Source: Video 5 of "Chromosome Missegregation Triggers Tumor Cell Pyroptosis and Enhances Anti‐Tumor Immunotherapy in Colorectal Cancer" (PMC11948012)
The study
The authors work with human colorectal cancer cells and mouse tumours, change the level of the transcription factor YY2 or of the mitotic checkpoint gene BUB1B, and examine cell division, cell fate and the immune response to tumours.

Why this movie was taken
It is the wild-type HCT116 (human colorectal cancer line) reference, paired with a movie of YY2-knockout HCT116 cells. It is live fluorescence imaging of mitotic division on an inverted microscope at 37 °C. Nuclei were stained with the DNA dye Hoechst 33342; the signal is displayed in green, presumably as a false colour. Single panel, 12 frames, one every 5 min according to the methods; the printed clock runs from 00:00 to 00:55, read as hours:minutes. No scale bar is seen in the two frames checked.

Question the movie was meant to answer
How do the shape, position and arrangement of the stained DNA change over time in a wild-type cell, and how long do any changes take?

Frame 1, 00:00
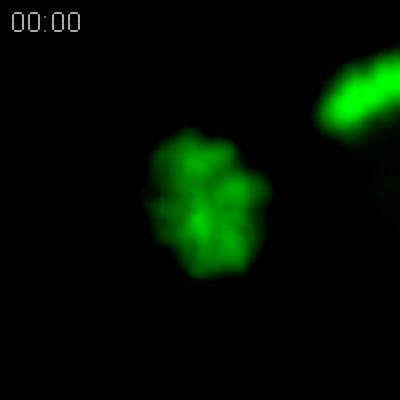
This HCT116 colorectal cancer cell appears to be entering mitosis, with its chromosomes condensed but not yet aligned. The Hoechst-stained DNA forms a broad, lumpy mass with a scalloped edge and uneven density, rather than the smooth oval expected of an interphase nucleus. That fits late prophase or early prometaphase. Hoechst shows neither the nuclear envelope nor the spindle, so whether the envelope has broken down is unknown, and an irregular interphase nucleus is not fully excluded by one frame.

In human cells generally, condensin compacts the chromosomes, and spindle microtubules then capture their kinetochores and bring them to the cell equator. Unattached kinetochores generate the mitotic checkpoint complex, in which BUBR1, the product of BUB1B, helps inhibit APC/C-CDC20. Once all are attached, APC/C triggers destruction of securin and cyclin B, separase cuts cohesin, and the sister chromatids part. This wild-type cell therefore sets the reference for how quickly and cleanly the DNA aligns and divides when YY2 is intact.

The neighbouring cell's DNA is brighter and packed into a curved band, cut off by the field edge. It is probably also mitotic, either a plate seen side-on or one separating chromatid set, but its stage is unresolved.

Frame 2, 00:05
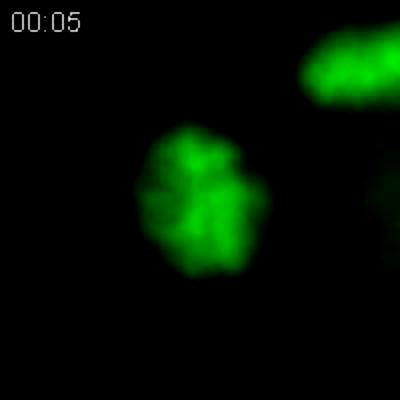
The central cell has not yet gathered its chromosomes at an equator: after five minutes its Hoechst-stained DNA is still a broad, lobed mass of nearly the same size. Dense regions through its middle and one side stand out more clearly against a dimmer flank. This could be continuing condensation by condensin or early chromosome movement, but a small focus change would look similar. The cell still fits late prophase or early prometaphase. If the envelope has already broken down, unattached kinetochores would be expected to keep the BUBR1-containing checkpoint complex active and anaphase blocked.

The neighbouring cell's DNA changed more. Its curved band has straightened, turned, shifted away from the central cell and become broader and dimmer. A separating chromatid set beginning to decondense could do this, as could a metaphase plate rotating or tilting with its spindle. With no clear sister set in view, anaphase cannot be claimed.

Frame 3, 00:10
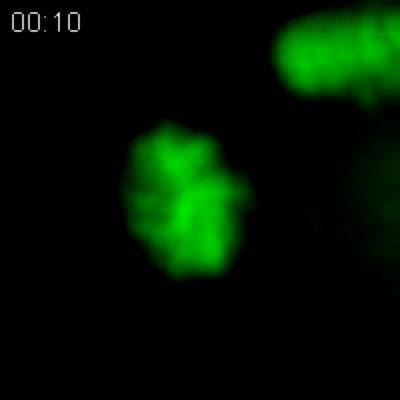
The central cell still has not aligned its chromosomes, and its DNA is barely rearranging. The Hoechst-stained mass keeps its size, its dense regions and the notch in its edge while moving sideways almost as one piece. In human prometaphase generally, spindle microtubules reshuffle chromosomes within minutes, so this stability weakens my earlier suggestion of chromosome movement. It does not show that an envelope is still closed: the outline is deeply lobed, whereas prophase nuclei in control cells of the same study are larger, rounder and finely speckled. Prometaphase with little net movement is therefore the likelier reading, and an early plate seen tilted or nearly face-on would also keep its pattern. Late prophase or an irregular interphase nucleus is less likely, but not excluded without an envelope marker.

The neighbouring cell's DNA shifts the same way, so part of the displacement is probably shared drift. Its mass also becomes slightly broader and dimmer, and a faint bump appears on its lower side. Continued decondensation after anaphase could explain this, but so could a tilting plate with a protruding chromosome. The weak, spreading haze below could be an out-of-focus sister set or an unrelated nucleus, so anaphase remains unproven.

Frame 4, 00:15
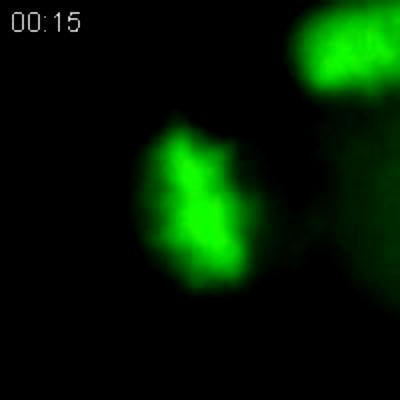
The central cell now appears to start gathering its chromosomes toward an equator, the first clear rearrangement in 15 minutes. Its Hoechst-stained DNA shows a denser, slightly bent band along the long axis of the mass, and the internal pattern that had persisted so far is broken up. The gathering is still slight: the mass is nearly as wide as before, and its flanks look dim mainly because the middle has brightened. The neighbour also brightens, so part of that gain is probably focus or exposure, but a general gain would not rearrange the pattern. Spindle microtubules are probably drawing chromosomes inward, the fringe being unaligned or out-of-focus chromosomes. This argues against an interphase nucleus and fits prometaphase after envelope breakdown. A face-on plate tilting toward edge-on could look similar. No sister sets have separated, as expected while unattached kinetochores sustain the BUBR1-dependent checkpoint.

The neighbouring cell's DNA stays one compact mass. Its brightening gives no support to my earlier decondensation reading, and its stage remains unresolved. The haze below it spreads, probably from an out-of-focus nucleus.

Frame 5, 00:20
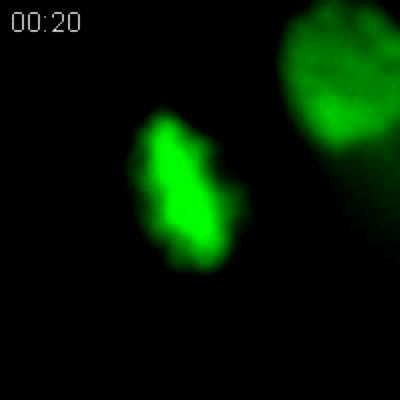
The central cell continues congression and now probably has most of its chromosomes on a metaphase plate. Its Hoechst-stained DNA has tightened into a straighter, denser bar, and the dim flanks have shrunk over five minutes. Continued narrowing in the same direction supports the alignment reading from 00:15, although rotation toward edge-on could add to it. The plate is not clean: small lobes still project from its sides, most clearly toward the neighbour. These are probably chromosomes not yet fully aligned, or arms sticking out. If any kinetochore there is unattached, BUBR1-containing checkpoint complexes would still restrain APC/C; no sister sets have parted.

The neighbouring cell's DNA now looks like a broad, rounded, dimmer body with mottled texture and one dense patch. This could be a plate turned face-on, since its width is near the central plate's length, or a decondensing or different nucleus moving into focus. Its lower edge extends downward while the central plate shifts the other way, so shared drift cannot explain the change.

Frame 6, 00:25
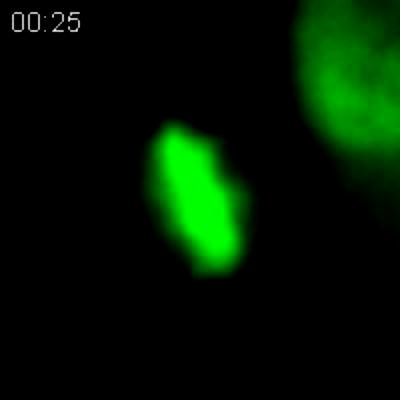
The central cell is consolidating its metaphase plate, drawing in most of the chromosome material that still stuck out five minutes ago. Its Hoechst-stained DNA is now a more compact, smoother-sided bar. The side lobes have shrunk against it or merged with it, although a dim bulge remains toward the neighbour. The dense core is slightly broader, as expected if outlying chromosomes are joining the plate, but signal saturation or a small tilt could also widen it. Visible gathering into a plate has thus taken roughly 10–15 minutes since 00:10. The DNA is still one mass, so anaphase has not begun. The checkpoint is probably waiting for the last kinetochores to attach, or has just been satisfied with securin and cyclin B still being degraded; Hoechst cannot tell which.

The neighbouring cell's DNA is dimmer and more mottled within a smooth, broad contour. This leans toward a decondensed nucleus, though a face-on plate remains possible. Both cells shift sideways together, probably partly from drift.

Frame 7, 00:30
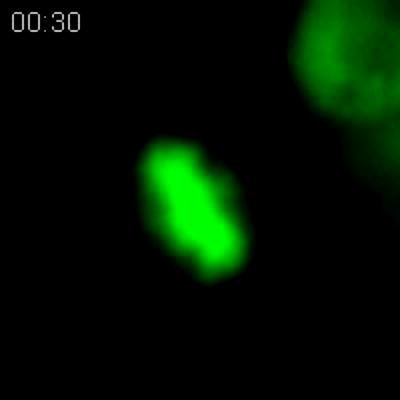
The central cell is holding its chromosomes at a metaphase plate rather than moving on to anaphase. Its Hoechst-stained DNA remains one dense bar, slightly shorter and turned about 10° from its 00:25 axis, with no gap along its length and no sister sets parting. Spindle rocking, common in human metaphase, probably explains the turn.

The plate is as tight as at 00:25: the bar has not widened, and the same share of its DNA lies in the central strip. Dim shoulders still flank it. These could be chromosomes oscillating about the equator, protruding arms, or a tilted plate edge. Their persistence without broadening suggests that congression has reached a steady state, with most chromosomes held at the equator. A recognisable plate has now lasted about 10 minutes, but whether BUBR1-dependent inhibition persists cannot be read from DNA alone.

The neighbouring cell's DNA stays broad, dim and mottled, favouring a decondensed nucleus. It moves away from the central plate, so common drift cannot explain both shifts.

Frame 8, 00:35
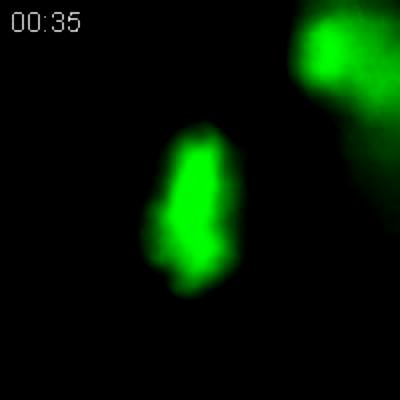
The central cell is still in metaphase, and its spindle has probably swung round, carrying the chromosome plate with it. The dense Hoechst-stained bar has turned roughly 35° in five minutes, against about 10° in the previous interval and in the opposite sense, while the neighbour's near edge hardly moves, so stage drift cannot explain it. In other human cells, cortical dynein complexes pulling on astral microtubules can turn the spindle this way [PMC6037482]; cell rolling could do the same.

The bar also looks longer and more irregular, with a dim lobe at one side of its lower half and a bulge opposite. These are probably unaligned chromosomes, protruding arms or a twisted plate, and the lobe does not look like a separating sister set. With no anaphase about 15 minutes after a recognisable plate formed, continued checkpoint inhibition is possible but unproven.

The neighbouring cell's DNA brightens sharply in one compact patch. This weakens my decondensed-nucleus reading: condensed chromosomes may be present, though refocusing or an overlapping nucleus could also explain it.

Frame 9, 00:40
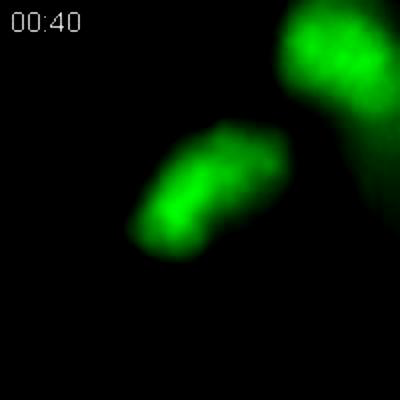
The central cell has lost its compact edge-on plate appearance, either because the spindle kept swinging and tilted the plate or because anaphase is starting. Over five minutes the long axis of the Hoechst-stained DNA turns by roughly another 45°, in the same sense as in the previous interval, so its upper end now leans toward the neighbour. A short dense band remains in the half away from the neighbour, while the near half becomes broad, dim and mottled. The neighbour does not dim, so this loss is local to the central DNA.

Two processes fit. Continued spindle swing could take part of the plate out of focus. Alternatively, cohesin has just been cut and a dim sister set is moving away from the dense one; the long axis would then have changed because the DNA is stretching along the spindle, not because the plate turned that far. The overall length barely changes, but this does not decide it: in a control cell of the same study the DNA also became rounded and lopsided, without lengthening at first, before two sets appeared. There is no clear gap and no second parallel band, so separation is unproven.

The neighbouring cell's DNA no longer shows one compact patch but several across a broad, smooth-edged body, so I gave too much weight to condensation at 00:35; a decondensed nucleus again fits better, with a face-on plate still possible.

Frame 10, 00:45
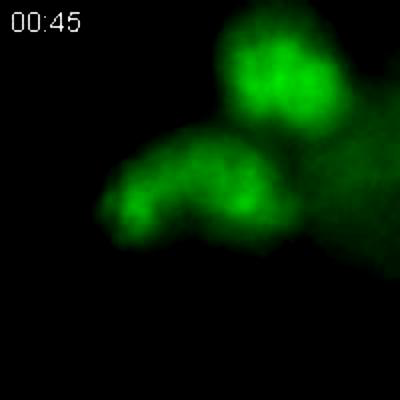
The central cell may now be entering anaphase: its Hoechst-stained DNA has changed from one lopsided mass into an arch with two dense ends and a notch between them. The denser half and the dim half of 00:40 could be two sister sets moving apart, which weakens the simple plate-tilt reading. If so, APC/C has let separase cut cohesin, beginning between 00:35 and 00:45, some 15–25 minutes after a plate was recognisable. But dim DNA still joins the ends, at about three quarters of the brightness of the weaker one; they are unequal in width, and the whole is only slightly longer. A bent or tilted chromosome ring seen partly face-on could look the same, and a true chromatin bridge cannot be told from overlapping, blurred sets.

The neighbouring cell's DNA moves toward the central cell, much farther than the central DNA shifts, so shared drift is not enough. It is now almost wholly in view as a lumpy, notched mass with a dim rim, which makes condensed chromosomes plausible again, while the haze beside it looks increasingly like a separate out-of-focus nucleus.

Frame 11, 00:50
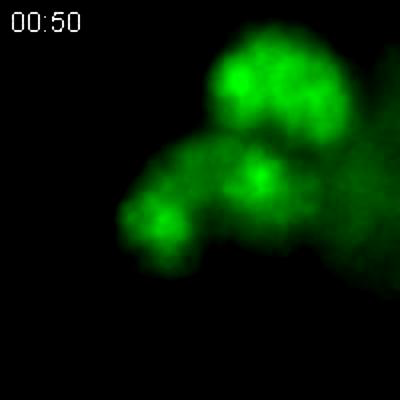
The central cell has probably separated its chromosomes into two sets: the two ends of the Hoechst-stained arch are now brighter and more compact, while the DNA joining them stays dim. The neighbour also brightens and sharpens, so focus contributes, but a general gain should have lifted the joining DNA too. This strengthens the anaphase reading without proving it. The dense centres are no farther apart than at 00:45, and the line between them has only turned by about 20°. In human cells generally, anaphase sets move apart by several micrometres in five minutes, so most movement may have finished by 00:45, or separation is partly along the viewing axis. A bent, tilted plate still could fit. The joining DNA is broad, more like out-of-focus chromosomes than a thin bridge, but lagging chromatin cannot be excluded.

The neighbouring cell's DNA is now a rounded, mottled body with several dense patches and a notch, fitting either an interphase nucleus or early mitosis.

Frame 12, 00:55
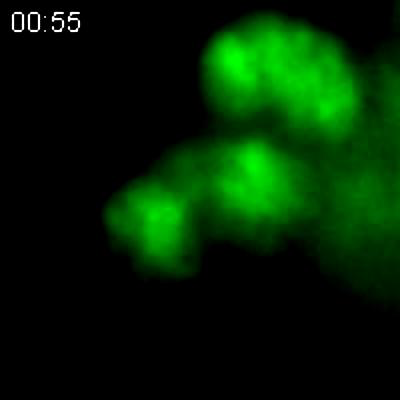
The central cell has probably separated its chromosomes into two sister sets and is in late anaphase or telophase. Its Hoechst-stained DNA now forms two broad masses, with dense cores lying roughly crosswise to the line between them, as sister sets would, although the larger one is nearly round. The dense part of each mass has spread, by about a third in the smaller and about 70% in the larger, without becoming brighter at its peak. The joining DNA has thinned only a little and is still nearly half as bright as the weaker set, so some of its chromatin may be moving into the sets, or leaving focus. This weakens the bent-plate alternative without removing it. The sets are hardly farther apart than at 00:50, so spindle elongation along the visible plane has probably largely finished; their broadening could be early decondensation or tilt. A lagging chromosome or bridge is not excluded by the remaining link, and Hoechst cannot show cytokinesis.

On this reading, chromosomes gathered from 00:10–00:15, formed a plate by about 00:20 and began separating between 00:35 and 00:45.

The neighbouring cell's DNA shows a deeper notch and draws slightly away, but it remains one mottled mass of unresolved stage.

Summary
This wild-type HCT116 cell probably completed a bipolar division of its DNA. At 00:00–00:10 its chromosomes formed a broad, lobed mass, most like prometaphase: it covered only 1.1–1.2 times the area of the later plate, whereas prophase nuclei in control cells of the same study covered about twice theirs. By 00:15 the DNA had begun to gather into a band, presumably moved by spindle microtubules, and by about 00:20 most lay on a plate, which held its width until 00:30. It then turned about 35° by 00:35, and the long axis of the DNA turned a further 45° or so in the same sense by 00:40. Sister separation probably began between 00:35 and 00:45. By 00:55 two DNA masses lay apart but still joined, on a line roughly perpendicular to the 00:30 plate. This fits anaphase, but the same line is only about 60° from the 00:35 plate and runs nearly along the 00:40 mass. The lopsided 00:40 mass may therefore have been the start of anaphase, already stretched along the spindle, rather than a tilted plate.

In human cells, BUBR1-containing checkpoint complexes hold back APC/C until kinetochores attach; separase then cuts cohesin. The order of events here fits that system, but Hoechst shows none of these proteins. The neighbouring cell's stage stayed unresolved.

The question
The movie answers it partly. The DNA went from a lobed mass (00:00) to a loose band (00:15), a plate (about 00:20–00:30) and two unequal-looking masses (00:55). Gathering took roughly 10–15 minutes from 00:10, with most of the narrowing between 00:15 and 00:20, and a recognisable plate preceded separation by about 15–25 minutes. Alignment is clearest at 00:25–00:30; two masses are clearest at 00:55. Anaphase onset is uncertain because 00:40–00:50 can be read in more than one way, and five-minute sampling limits every interval. Nuclear envelope breakdown, cytokinesis and mitotic exit are not seen, so total mitotic time is unknown. One cell cannot give a wild-type average or show YY2's effect.

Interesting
1. The plate turned about 35° between 00:30 and 00:35, yet the final separation axis fits the 00:30 plate better. If 00:40 was already anaphase, the spindle swung and returned; if it was still metaphase, the plate went on turning in the same sense. Cell rolling is also possible. Confidence is high for the first turn, low for its cause and for what followed. Labelled tubulin, a membrane marker and partial dynein inhibition with one-minute z-stacks would test this.

2. Broad, dim DNA joined the two masses from 00:45 and was still nearly half as bright as the weaker mass at 00:55. It could be lagging chromosomes, a bridge or out-of-focus chromatin. Control cells of the same study also end as unequal, joined or touching masses, so this is not by itself a sign of a segregation error, and confidence in one is low. H2B and centromere labels in z-stacks, with PICH staining for ultrafine bridges, would distinguish these.

3. The neighbour's DNA changed from a dense band to a broad, mottled body, then a notched mass by 00:55. It might be a nucleus reforming in a lobed shape after mitosis, but refocusing or another nucleus is possible. Confidence is low. A wider field with lamin and H2B markers would test it.

